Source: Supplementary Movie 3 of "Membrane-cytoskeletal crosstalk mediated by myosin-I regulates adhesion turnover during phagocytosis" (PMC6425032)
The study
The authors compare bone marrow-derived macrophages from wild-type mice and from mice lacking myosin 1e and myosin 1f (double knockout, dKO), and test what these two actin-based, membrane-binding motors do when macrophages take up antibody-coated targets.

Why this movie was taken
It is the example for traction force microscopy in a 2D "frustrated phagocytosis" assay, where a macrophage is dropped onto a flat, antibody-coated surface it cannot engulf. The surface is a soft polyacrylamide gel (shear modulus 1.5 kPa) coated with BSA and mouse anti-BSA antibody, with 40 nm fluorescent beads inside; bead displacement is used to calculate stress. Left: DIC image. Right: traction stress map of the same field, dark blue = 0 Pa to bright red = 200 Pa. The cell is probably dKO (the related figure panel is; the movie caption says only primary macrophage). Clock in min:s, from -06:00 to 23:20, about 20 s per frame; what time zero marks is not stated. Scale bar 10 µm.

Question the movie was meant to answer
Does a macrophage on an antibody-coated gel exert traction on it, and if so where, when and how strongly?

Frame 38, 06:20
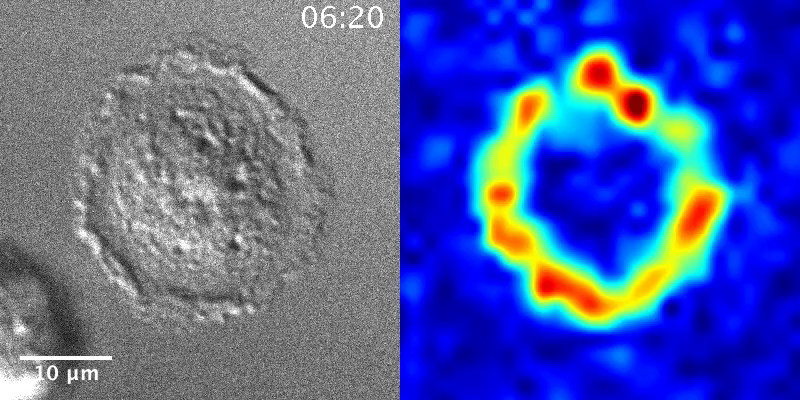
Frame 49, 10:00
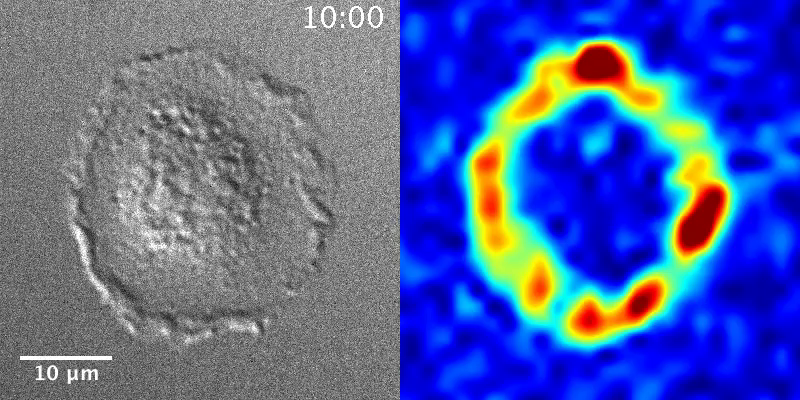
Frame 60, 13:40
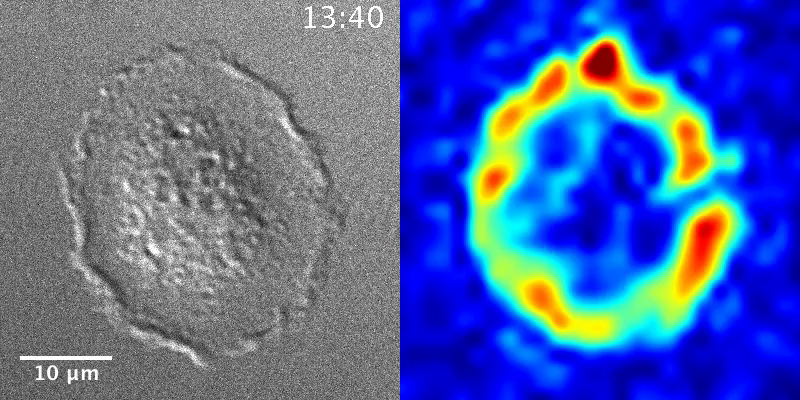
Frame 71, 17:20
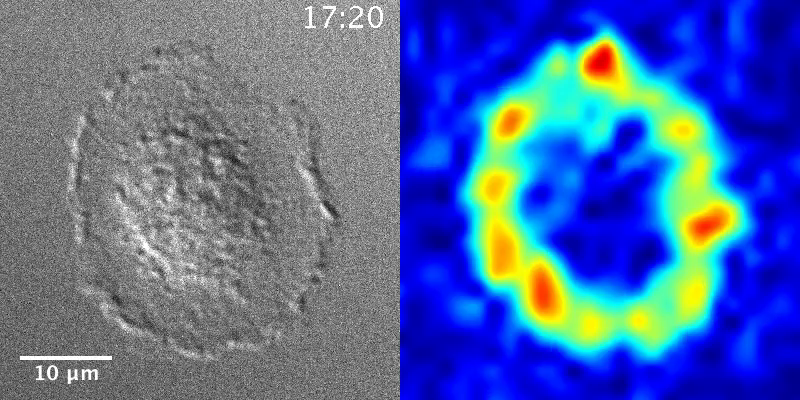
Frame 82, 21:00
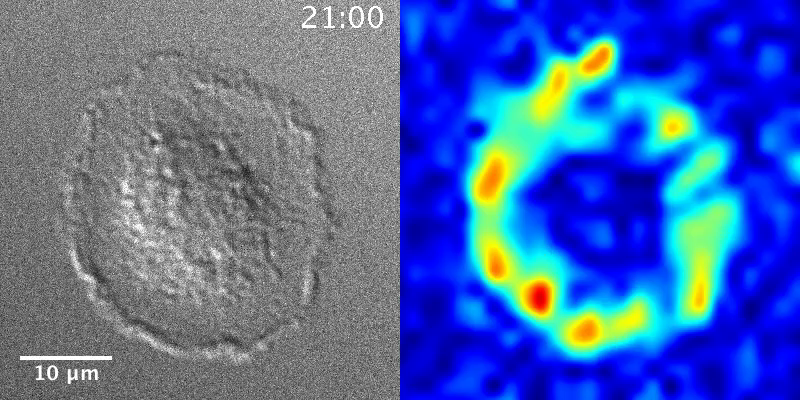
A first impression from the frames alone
Load repeatedly returns to the same few addresses around the rim. After weakening, strong stress tends to reappear at nearly the same places rather than at random. The lower-left site is strong around 10:40, 13:00, 17:20, 20:40 and 23:20. The bottom site is strong around 10:00, 15:40 and 21:20. The right-flank site is strong around 10:00-13:00, 17:20-19:40 and 21:20. This looks like spatial memory: adhesions that survive unloading and are re-engaged by actin, or gel patches that favour grip. The notes describe individual recoveries but not this rim-wide pattern.

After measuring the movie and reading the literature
Pulling hot spots stay at fixed rim sites
In the one macrophage that could be measured, the strongest pulling on the gel stayed at about four places on the rim for 17 minutes, and the spots flickered there rather than letting go and finding the place again.

First, what could not be done: no other traction movie, adhesion image or bead image exists here, so this is one cell, unreplicated, and the cause is untested. The two tests of memory came out against it.

Once this macrophage has finished spreading, it pulls on the gel in an uneven ring. The first reader saw strong spots come back to a few places and proposed spatial memory. The places are real; the coming back is mostly flicker.

I converted the colour map to Pa and unwrapped the ring into angle against time. In frames 38-89 a fixed profile explains 40% of the variance, against 2% when each frame is rotated at random and 14% (maximum 34%) when 4-minute blocks are kept whole. Self-similarity stays near 0.3 out to 16 minutes; a synthetic drifting ring loses it. The addresses are top, right flank, lower left and bottom. The top, strongest of all, was not in the first reader's list.

These sites rarely let go. None fell below 50 Pa. Frames below 75% of a site's own mean were 0, 1, 2 and 5 of 52 for lower left, bottom, right and top.

Does recurrence need memory? A fixed profile plus random fluctuations gives the same clustering of peaks (3.38 against 3.34, p=0.59), while fluctuations alone never do. A peak vanished for two or more frames six times and returned six times; the memory-free surrogate gives 6.0 absences with 95.5% returning. Fluctuations lose their correlation in about 3 minutes.

The profile is not wholly constant. The top weakened from 177 to 127 Pa and the 70-degree site from 157 to 100, more than the ring. A slowly drifting bias also fits.

Artefacts limit precision. Peaks are locked to the 1.73 um PIV lattice, so 'same place' means within 2-3 um. A simulated uniform ring on that lattice varies 1-4% against 13% observed and does not match its angles. Frozen noise is about 6 Pa against 18 Pa. Bead-density error is not excluded.

What holds the bias is inferred. Convex corners carry modestly more stress (r=0.33-0.47, p=0.02-0.03 uncorrected). Lasting adhesions are plausible: dendritic-cell podosomes re-form on a persistent integrin framework. But in this paper dKO actin recovery has a normal half-life, only a smaller mobile fraction, and actin patterns on a moving wave decorrelate within about a minute.

Fig. 2a shows six frames of this cell with the same hot spots, uncommented; only whole-cell strain energy is plotted.

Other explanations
1. True memory (surviving adhesions re-engaged after unloading). For: top peak moved to 102-108 deg in frames 77-79 and came back near 90-94, weaker; right-flank peak absent in frames 81-82, back at 346 deg in frame 83; precedent in podosome clusters. Against: sites seldom unload; both recurrence tests are matched without memory; the 70-deg site faded and did not recover. About 0.08. A small memory effect cannot be excluded with 6 events.
2. Geometry (corners concentrate stress) as main cause of the profile. For: a check. Against: weak correlation, noisy outline, uncorrected p. About 0.3.
3. Gel patches (IgG or stiffness). For: fixed position. Against: no IgG or bead image, so untestable; the early hot spot near 70 deg gave way to 90, though the rim was still expanding. About 0.2.
4. Analysis artefact. Lattice locking is real but a uniform ring on the lattice does not reproduce the profile. Frozen background noise SD is about 6 Pa against 18 Pa. Pre-contact map does not predict late ring (r=-0.06 mean, -0.005 SD). Bead-density gain error and per-frame regularisation are not excluded; raw bead images are needed. About 0.1.

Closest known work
PMC4179490 (opened at passages), nearest: in dendritic-cell podosome clusters a long-lived beta2-integrin framework hosts repeated actin-core formation 'at the same or adjacent sites'; about 17% of sites hosted a return. Same: lasting sites with flickering activity in a myeloid adhesive array. Differs: proteins, not force; podosome cluster, not an IgG rim. What is left as new is only a one-cell force map with a lasting uneven profile.
PMC8585483 (opened at passages): actin 'teeth' in FcR phagocytosis; a few stay in place, more commonly they move at about 5.6 um/min. Differs: bead target, no fixed traction addresses.
PMC6425032 (source, opened): slower adhesion turnover in dKO.
PMC2581916 (opened at passages): fibroblast edge and traction during spreading, late periodic contractions; no recurrent address in passages read.
PMC13142426 (opened at passages): dKO RAW cups with repeated constriction and relaxation; no site-by-site traction in passages read.
Not read: Kovari 2016 (not found). The last search failed, so immune-synapse traction was not searched.

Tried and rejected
First DIC outline was spoiled by the scale bar, giving a false curvature spike at lower left; redone with bar and clock masked. Drift: DIC registration between frames 38 and 86 within 0.5 px vertically and about 2 px horizontally. Pre-contact noise as predictor of hot spots: none. Lattice as maker of the addresses: simulated, rejected. Memory beyond a fixed profile: two surrogate tests, not needed. Scale-bar measurement failed; scale taken from lattice period = 1.73 um. Movies 13 and 14 as replicates: not matched.

